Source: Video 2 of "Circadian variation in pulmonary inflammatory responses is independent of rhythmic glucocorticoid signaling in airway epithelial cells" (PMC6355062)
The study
The authors ask how the glucocorticoid receptor (GR) in particular lung cell types contributes to daily timing in the lung. They delete GR in airway epithelium (Ccsp-GR-/- mice) and compare with GR wild-type littermates.

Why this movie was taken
It is one of two movies of living lung slices (275 µm thick, cut by vibratome, kept in luciferin medium) from mice carrying PER2::LUC, a luciferase fusion reporting the clock protein PER2. Grey level is bioluminescence: brighter means more light from the reporter. Dexamethasone, a synthetic GR agonist (200 nM), was added part-way through; the frame is not given. The slice contains bronchioles and surrounding parenchyma, which the authors measured separately. The file has no labels; from file order this is probably the Ccsp-GR-/- slice, but it could be the wild type. Single panel, luminescence microscope, light collected in 1 h bins, 166 frames (probably one per hour). No scale bar.

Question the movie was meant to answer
How does PER2::LUC light change over time in the bronchioles and in the parenchyma, before and after dexamethasone?

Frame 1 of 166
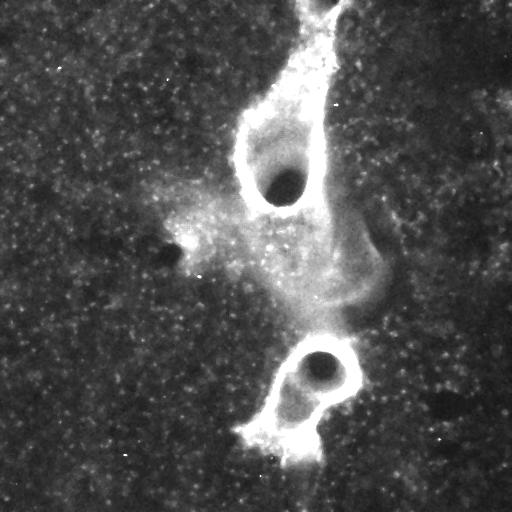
This living lung slice holds two clear sections of bronchiole, each an epithelium-lined tube around an air-filled or medium-filled lumen, and the edge of a third lumen just enters the field above the upper one. They are set in parenchyma made of alveolar epithelium, capillary endothelium, fibroblasts and macrophages. Each cell type can run its own clock: CLOCK and BMAL1 drive *Per2*, PER2 accumulates and joins CRY to repress them, then is degraded, giving a cycle of about 24 h. PER2::LUC light follows the fusion protein's abundance, provided luciferin and ATP are not limiting. In other work, ligand-bound GR binds the *Per1* and *Per2* genes directly (PMC3479129), so dexamethasone can shift or synchronise cellular clocks. If this is the Ccsp-GR-/- slice, club cells should lack that direct input while parenchymal cells keep it.

At the start, the bronchiolar walls already carry abundant reporter, bright enough to saturate the display and so hide any modest early rise. Parenchymal light is much weaker and grainy, with scattered soft bright grains that are probably individual cells or small clusters. The diffuse glow between the two airways probably comes from airway wall lying deeper in the slice. The bronchiolar epithelium, rich in club cells, is therefore probably the dominant PER2::LUC source, but one frame cannot reveal clock phase or whether the cells are synchronised.

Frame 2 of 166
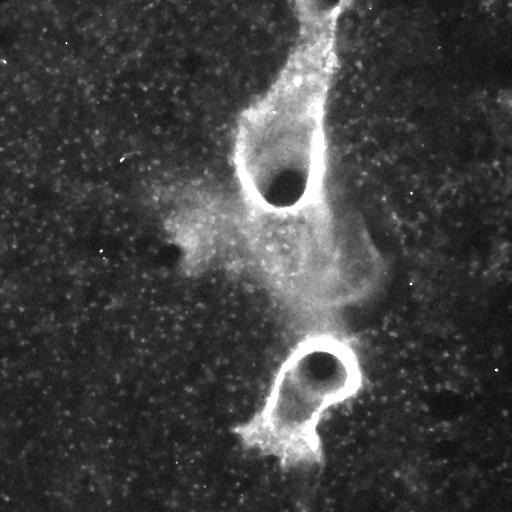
The bronchiolar epithelium and the parenchyma both lose PER2::LUC light sharply over what is probably one hour. The upper airway's obliquely cut wall and the ragged lower end of the other bronchiole drop out of saturation, exposing grainy detail, and the bright patch beside the small dark space fades with them. Wherever light can be read the loss is roughly a fifth to a quarter, and the dim parenchyma loses about as large a share as the epithelium. The curved walls around both open lumens stay saturated, so any loss there is hidden.

A fall this steep does not by itself rule out the clock. PER2::LUC half-life is about 3 h, and can be nearer 1 h, in cultured cells (PMC11223080), so a stop in synthesis could remove a fifth or more in an hour. Luciferase output settling after the slice met fresh luciferin medium would also dim every tissue by a similar share, and cells injured by cutting could lose ATP or reporter. The airways keep their shape, so the tissue has not collapsed. A later rebound would favour rhythm, and a lasting loss would favour settling or injury.

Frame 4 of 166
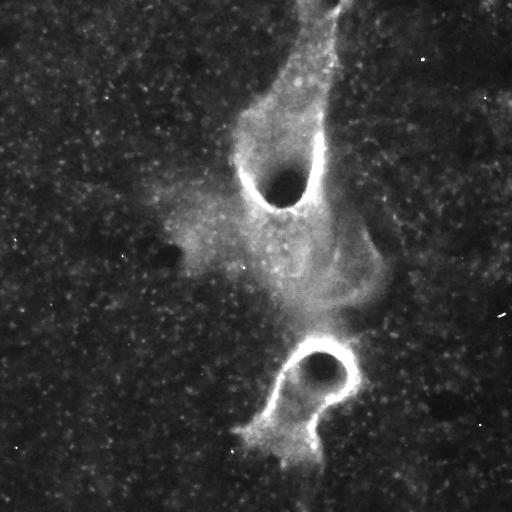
The bronchiolar epithelium keeps losing PER2::LUC light, now in smaller hourly steps than the first drop. The upper airway's obliquely cut wall dims at each step, and the saturated rim around its lumen thins and shortens. The lower bronchiole's ragged end fades too, while its curved wall stays mostly saturated. The patch beside the small dark space weakens with them. The parenchyma now loses much less than the epithelium, even as a share of its own light.

A slowing decline fits early settling of luciferase output, with PER2 turnover now perhaps contributing. If *Per2* transcription is in its falling phase, degradation over hours could produce this slope. The visible losses are greatest in obliquely cut epithelium, so cutting injury also remains possible. Both airways keep their outline, which argues against gross epithelial shedding.

The sharpest parenchymal specks change place every frame, so they are probably detector hits. Only the softer, persistent grains are likely cells.

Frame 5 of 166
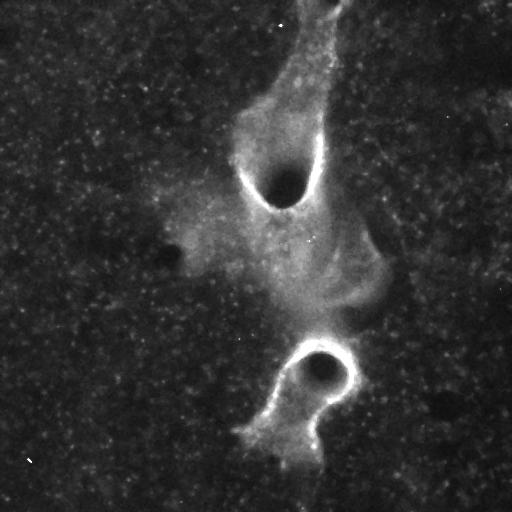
The bronchiolar epithelium is still losing PER2::LUC light, and the loss now shows in the walls that had been too bright to read. The lower bronchiole's curved wall thins and breaks into patchy, textured signal along its flanks, and the saturated rim around the upper lumen narrows on both sides. The obliquely cut wall and the deeper airway glow dim by another modest step, while the parenchyma falls slightly at most.

Both airways and the deeper epithelium are declining together, which suits a shared cause: PER2 being degraded faster than it is made in cells at similar clock phases, or luciferase output still settling throughout the slice. The earlier hint that obliquely cut epithelium lost most now looks weaker, because saturation was hiding losses elsewhere, so local cutting injury is less likely to be the main cause. Both lumens keep their shape. Only a later trough and rebound would show that the clock is driving this fall.

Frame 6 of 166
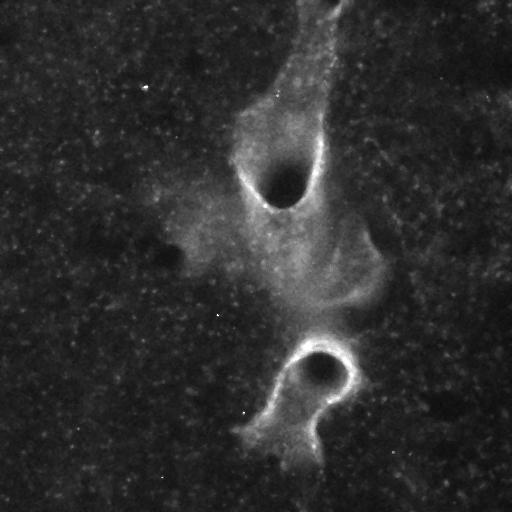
The bronchiolar epithelium goes on losing PER2::LUC light, and nearly all of its wall is now dim enough to read. The rim around the upper lumen drops out of saturation on both flanks, and the lower bronchiole's curved wall keeps only small near-saturated stretches. The obliquely cut wall and deeper airway glow fade by another modest step. The parenchyma now dims more clearly, with many of its soft grains weakening.

The rims probably stay brightest because epithelium seen edge-on stacks more cells in the light path, so they need not hold more PER2 per cell. A modest hourly loss across airway and parenchyma is compatible with PER2 turnover outpacing synthesis, since its half-life in other cells is a few hours. Because cell types with different GR status dim together, a shared phase or a slice-wide luciferase effect is likelier than an airway-specific one. No region yet turns upward, so the trough has not been reached.

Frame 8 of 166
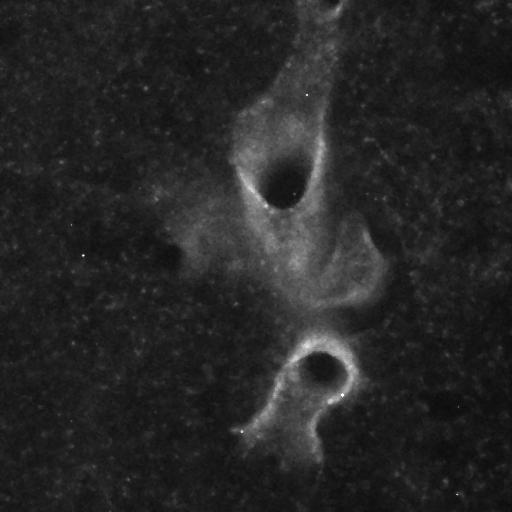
The slice keeps losing PER2::LUC light in every compartment, and the loss has not yet ended. Both airways, the deeper glow and the parenchyma dim over each of the two hours; the lower bronchiole's curved wall falls out of saturation, so almost all the epithelium can now be read, and many soft parenchymal grains sink toward background. The hourly step in the cut wall is smaller than before, but it remains a similar share of the light that is left, about 15–20%.

Loss of a nearly constant share each hour is what first-order breakdown of PER2 would give once synthesis is low, and it implies a half-life of about 3–4 h, close to values measured for PER2::LUC in cultured cells (PMC11223080). CRY–PER complexes are therefore probably holding *Per2* transcription low while existing protein is degraded. Slow settling of luciferase output could still add to it. Epithelium and parenchyma appear to be on the same falling slope, with no sign of a trough. Both lumens keep their outline, so gross tissue loss remains unlikely.

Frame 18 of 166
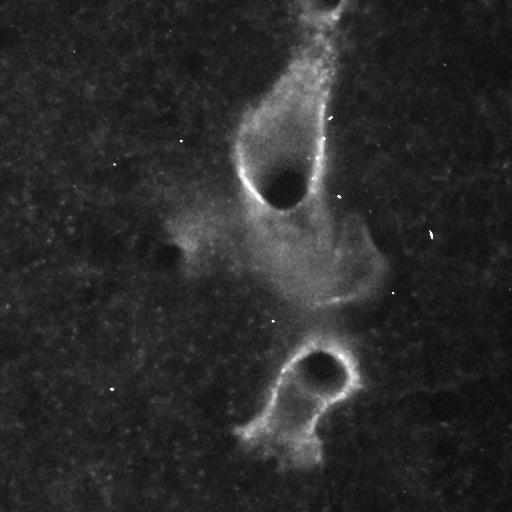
The lung slice passes its first trough and begins to build PER2::LUC again, in airway and parenchyma alike. Light in both airways falls until about frames 10–12, turns up weakly by frame 13, then climbs faster, until the rims of the upper lumen and the lower bronchiole's ragged end are bright again by frame 18. This rebound favours a clock-driven cycle and weakens lasting injury or luciferin loss as the main cause of the fall. As PER–CRY repression wanes, CLOCK–BMAL1 probably reactivates *Per2*, and synthesis overtakes degradation. Early dexamethasone addition cannot be excluded, but the gradual turn needs no such trigger.

Parenchyma turns at nearly the same time, by frames 10–13, and has gained about a fifth by frame 18. Its individual soft grains brighten too, even far from any airway, so the rise is not just light scattered from the bronchioles. The patch beside the small dark space recovers strongly, and the rest of the deeper glow more gently. The compartments therefore share a phase, perhaps set by the mouse's own daily timing or by cutting and fresh medium. One trough does not yet give a period.

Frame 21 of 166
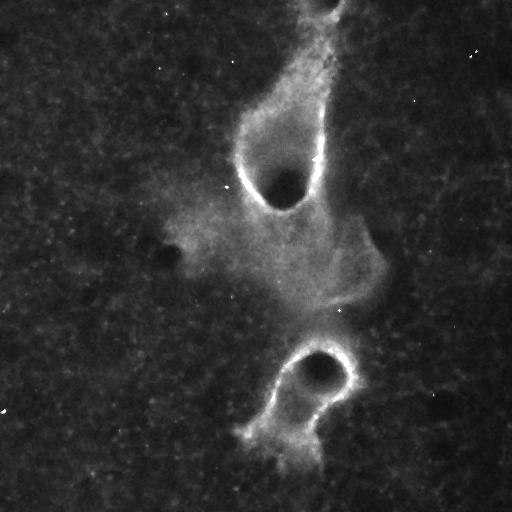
The bronchiolar epithelium is still accumulating PER2::LUC, so synthesis continues to outpace degradation roughly ten hours after the trough, if frames are hourly. Light strengthens along both flanks of the upper lumen, whose edges reach near-saturation, around the arch of the lower bronchiole and in its ragged end. The gain appears smaller in the last hour than in the one before, but saturation in the rims and a single step cannot show that a peak is near.

The deeper airway glow brightens too, including beside the small dark space. Parenchyma goes on rising gently; scattered light from the brighter airways adds a little near their walls, but the persistent soft grains themselves strengthen. All compartments therefore remain on the same rising slope. The smooth continuation still needs no dexamethasone trigger and fits waning PER–CRY repression with CLOCK–BMAL1 driving *Per2*.

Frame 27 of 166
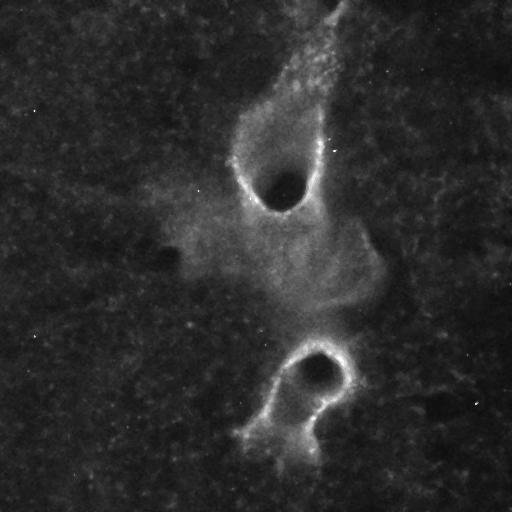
The bronchiolar epithelium passes its first PER2::LUC peak, at about frames 21–23, and degradation again outpaces synthesis. The rims of the upper lumen hold near-saturation through those frames, then narrow and dim steadily to frame 27. The lower bronchiole's arch fades less, perhaps a slight phase lag. Trough to peak took roughly 11 frames, which fits a cycle of about 24 h if frames are hourly. Rebuilt PER–CRY complexes are probably repressing CLOCK–BMAL1 again. Nothing in this smooth turn suggests a dexamethasone response.

The deeper airway glow peaks with the cut walls and declines. Parenchyma also crests, near frame 22 on one side of the airways and two or three frames later on the other, and starts to ease. Its swing is much smaller than the airway's, so its cells probably hold less PER2 or are less well aligned with one another.

As the obliquely cut wall fades, it resolves into cell-sized bright grains separated by darker gaps. Epithelial cells may differ in PER2 level or phase, but a small focus shift could also sharpen them.

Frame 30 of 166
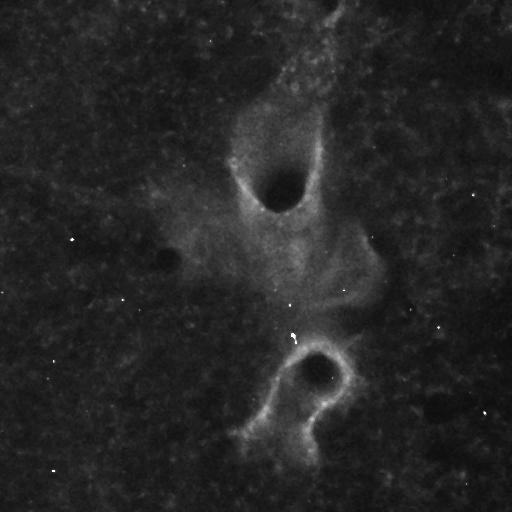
The bronchiolar epithelium is now well into its second PER2::LUC decline, losing light at each step without levelling off. The rim of the upper lumen leaves near-saturation, the obliquely cut wall fades strongly, and the deeper airway glow weakens with them. The lower bronchiole's arch now clearly dims too but stays brightest, which fits a slight phase lag, although more epithelium in the light path there could also explain it.

PER2 degradation is probably outrunning synthesis while PER–CRY complexes repress CLOCK–BMAL1. A second fall, long after the medium change, strengthens the rhythmic reading. An acute GR-driven rise in *Per2* would oppose this slope, and none is visible in any compartment.

Parenchyma falls along with the airway, in gentler steps that match its smaller rise. Some grains in the cut wall blur into small rings, suggesting a focus drift that may exaggerate local losses, but it would not readily explain the broad fading of the airways.

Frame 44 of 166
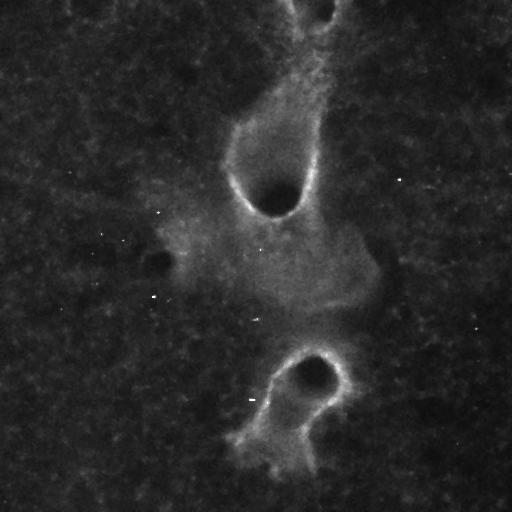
The bronchiolar epithelium completes one full clock cycle and starts another. PER2::LUC falls to a second trough near frames 34–36, rises faintly by frame 39, then climbs strongly until the upper lumen's flanks are near-saturated at frame 44. About 24 frames separate the troughs, a circadian period if frames are hourly. PER–CRY repression is probably waning again, letting CLOCK–BMAL1 drive *Per2*. The turn falls where the rhythm predicts, so it needs no dexamethasone trigger.

The lower bronchiole turns at about the same time, making its suggested phase lag small at most. The deeper airway also recovers, and its patch beside the small dark space turns first, by one to two frames. Parenchyma reaches its own trough near frames 35–37 and rebounds with the airway, but by less than in the first cycle, so its shared rhythm is already weakening.

The slice has shifted slightly, bringing more of the lumen above the upper airway into view. Sharper focus may exaggerate the rims' gain, but the whole cut wall brightens.

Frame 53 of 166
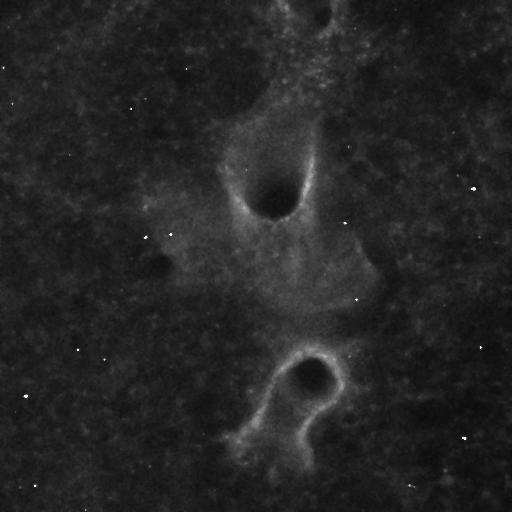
The bronchiolar epithelium crests for a second time and enters its third PER2::LUC decline. The upper lumen's rim and obliquely cut wall are brightest around frames 45–46, then fade from frame 49, most clearly by frame 53. This peak comes about 24 frames after the first, matching the trough spacing and strengthening the circadian reading. PER–CRY complexes are probably repressing CLOCK–BMAL1 again while existing PER2 is degraded. The turn comes on schedule, with no sign of a dexamethasone response.

The airway section above dims too, and the deeper airway fades more modestly. The lower bronchiole's arch crests with the rest and only fades more slowly, so its earlier phase lag gains no support. Between the upper airways, the fading wall again resolves into bright cell-sized grains, possibly cells with later phases or more PER2, although the softened left flank suggests focus also changed. Parenchyma crests near frames 46–48 and eases, in step with the airway, but its swing is only about half that of the first cycle. Its cells are probably drifting out of step with one another.

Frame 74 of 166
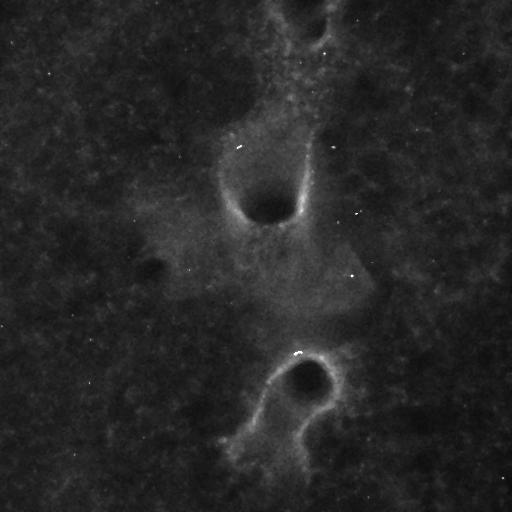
The bronchiolar epithelium completes a third PER2::LUC cycle on schedule. Light in the upper lumen's rim and obliquely cut wall reaches a trough near frames 58–59, turns up by frame 63, crests around frames 70–71, and the cut wall has begun to fade by frame 74. Trough and peak each come about 24–25 frames after the last, so CLOCK–BMAL1 drive and PER–CRY repression probably keep alternating without an outside trigger. No phase jump or abrupt surge suggests dexamethasone has acted.

The rims no longer reach near-saturation, so the rhythm is damping. In cultured fibroblasts such damping comes from undamped single-cell clocks drifting out of phase (PMC3315561), and that is probable here: parenchyma keeps about the same average light while its cycle shrinks, which argues against luciferin running down as the main cause.

The deeper airway's patch beside the small dark space is already bright at frame 63 and clearly dimmer at frame 74, which strengthens the suggestion that it leads the rims slightly. The lower bronchiole follows the same cycle with a shallower dip. Parenchyma still rises and falls faintly near the airways, in step with them, but is almost flat farther away. The airway section above continues to open as the tissue shifts.

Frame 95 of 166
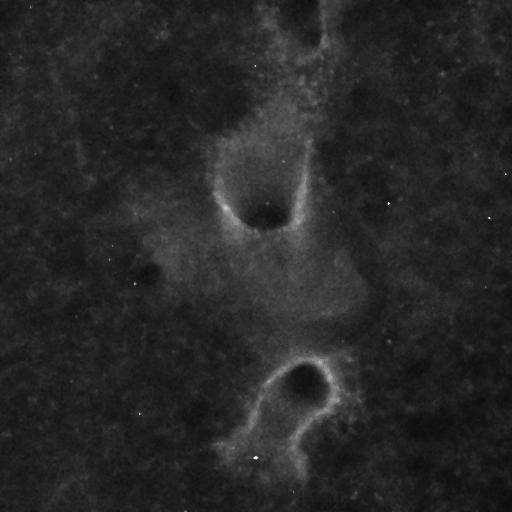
The bronchiolar epithelium goes through its fourth PER2::LUC trough and climbs again, still on its own schedule. The upper lumen's rims and obliquely cut wall fade to a low around frames 81–85, turn up by frame 88 and brighten steadily to frame 95, with the trough again about 24–25 frames after the last. PER2 breakdown has probably relieved CLOCK–BMAL1 once more. The lower bronchiole dips and recovers at about the same time, but more shallowly.

The deeper airway's patch beside the small dark space is already bright at frame 85, while the rims are barely turning. This repeated lead suggests a stable phase difference between airway regions, though drifting focus could contribute.

The rims stay well below their early brightness, so damping persists. Parenchyma shows no clear rise, although its cells should keep GR in either genotype; this argues against a strong dexamethasone response so far. In the airway, a response that happened to coincide with the scheduled upswing would be harder to exclude.

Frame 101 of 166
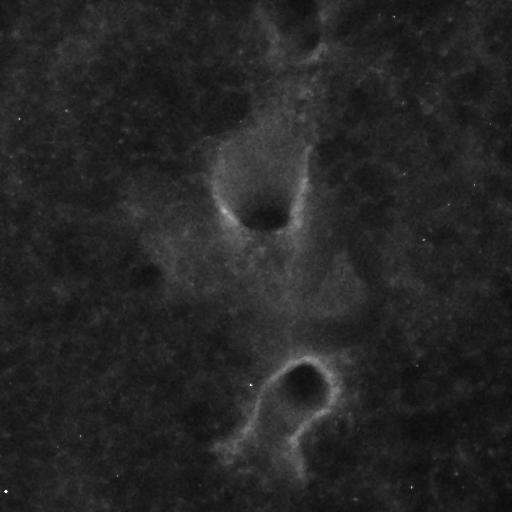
The bronchiolar epithelium rounds a low, broad fourth PER2::LUC crest, with synthesis and degradation close to balance before degradation begins to win. The upper lumen's right flank changes little through about frame 98, then dims by frame 101, while the grainy wall between the two upper airways fades more. This turn comes about 24–26 frames after the last peak, as expected if rebuilt PER–CRY complexes are again restraining CLOCK–BMAL1.

The deeper airway's patch beside the small dark space weakens too, and the lower bronchiole's arch, which crested near frame 94, fades more gently. The airway section above changes shape and alveolar outlines sharpen, so tissue movement or focus contributes to these small differences.

Parenchyma stays level, its earlier shared rhythm now almost gone. No compartment shows a surge, and the airway turned over on schedule, so the upswing before it probably owed nothing to dexamethasone.

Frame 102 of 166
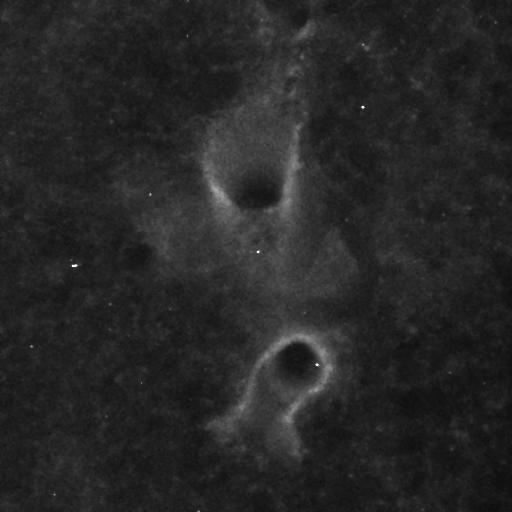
The bronchiolar epithelium shows no clear PER2::LUC response over this hour. The upper lumen's flanks are level or slightly dimmer, as expected just after the fourth crest, and the lower bronchiole's arch keeps about the same light. Parenchyma stays weak and grainy.

What does change is the position of the whole slice. All three airway sections, the deeper airway and the small dark space jump together by about the same distance, unlike the slow earlier drift. Tissue contraction would alter the spacing between airways, so the dish was probably handled, which makes this a plausible moment for dexamethasone addition, though the frames cannot confirm it.

If the drug has just arrived, little change would be expected yet: GR must enter nuclei and raise *Per2* transcription before new PER2::LUC accumulates. The airway is entering its falling phase, so a GR-driven rise should now stand out against the slope. If airway GR is absent, continued decline there alongside a parenchymal rise would be the telling pattern.

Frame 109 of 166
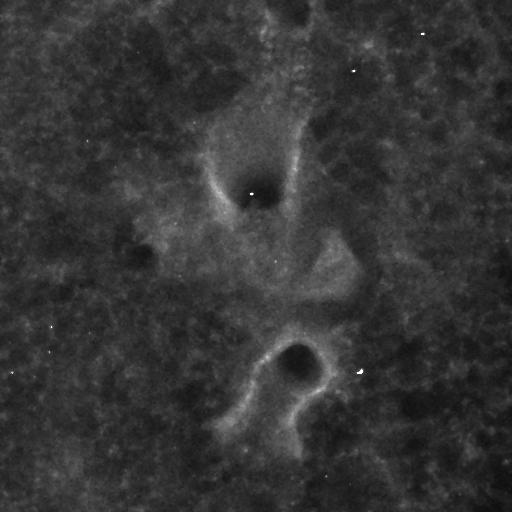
Parenchymal cells now accumulate PER2::LUC, in their clearest rise so far. Soft grains between the alveolar spaces brighten by frame 104, plainly by 105, and further to 109, even far from any airway. The rise begins within two or three hours of the frame 102 jump and builds gradually, as new protein would; an added luciferin supply should instead have lifted all tissue at once, and the jump brought no such step.

The bronchiolar epithelium responds later and less. Its rims hold nearly steady to about frame 107, as expected near their scheduled trough, then begin to brighten by 109. Because parenchyma above and below shares their light path, much of that early gain could be parenchymal; compared with the tissue beside them, the rims reach a shallow low near frames 105–107 and have barely turned.

This is broadly the pattern expected if dexamethasone arrived at the jump: GR probably raises *Per2* transcription in parenchyma, while club cells lacking GR lack that direct drive. It supports the Ccsp-GR-/- identity without proving it. Handling alone could contribute, since medium exchange shifts clocks in atrial explants (PMC3479129).

The triangular patch in the deeper glow brightens even more than the parenchyma, so calling it purely airway epithelium now looks doubtful; GR-competent mesenchyme or vessel wall may contribute.

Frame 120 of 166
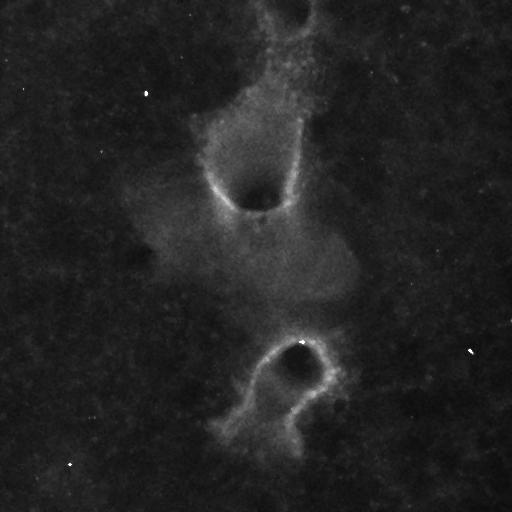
The parenchyma peaks and falls, and the bronchiolar epithelium follows it several hours later. Parenchymal PER2::LUC crests near frames 111–113, slips from 114, then falls steeply until most alveolar texture is lost at frame 120, already below its level before the jump. Dexamethasone-bound GR has probably driven a pulse of PER2 that is now being degraded, and an undershoot suggests many cells were brought into the same phase. A second parenchymal peak near frames 135–137 would indicate synchronised clocks rather than one transient induction.

The upper lumen's flanks and the lower bronchiole's arch brighten with the parenchyma at first, peak near frames 114–116, and have eased only modestly by 120. Set against the tissue beside them, which removes light from overlying parenchyma, the rims crest later still, around 117–119. That is about 24 frames after their last crest, so the epithelium has probably kept its earlier schedule and now lags the parenchyma by some 5–7 h. Yet this crest is higher than the last, reversing the damping. GR-competent muscle or fibroblasts beneath the epithelium, some cells that kept GR, or sharper focus could add this light.

The triangular patch crests and fades with the parenchyma, which strengthens the suggestion that its light comes partly from GR-competent mesenchyme or vessel wall.

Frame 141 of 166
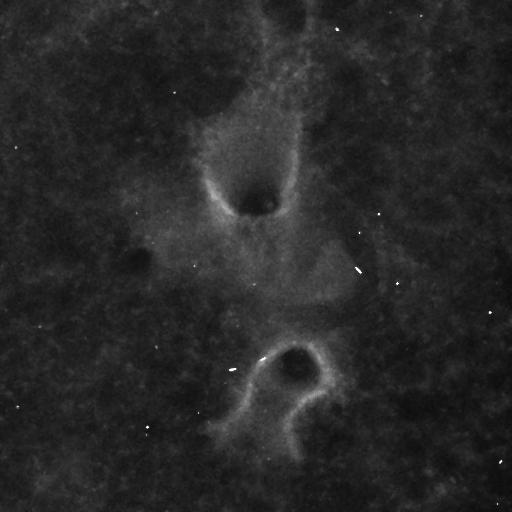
Parenchymal cells complete a second PER2::LUC cycle, so their clocks now seem to be running together. Light sinks to a trough around frames 124–126, returns across alveolar tissue by frame 131, is strongest around frames 135–137 and eases by frame 141. This second peak falls about a day after the first, as predicted for synchronised clocks, and a single transient GR-driven induction would not explain it. The trough lies well below the steady light seen before the jump. That fits cells which had been cycling out of step, averaging to a constant level, and were then aligned by dexamethasone-bound GR acting probably through *Per* genes. Some cells may instead have been restarted; the summed light cannot distinguish these.

The bronchiolar rims also fall and rise again, but later and more shallowly. They are lowest near frames 128–131 and recover by 138–140; compared with the tissue beside them, their low comes at 130–134 and they are still near or below their crest at 141. The epithelium thus trails the parenchyma by several hours, close to where its own pre-jump rhythm predicts, consistent with missing airway GR. The triangular patch nearly disappears and returns with parenchyma, further supporting a GR-competent, non-epithelial contribution, although focus changes sharpen its edge.

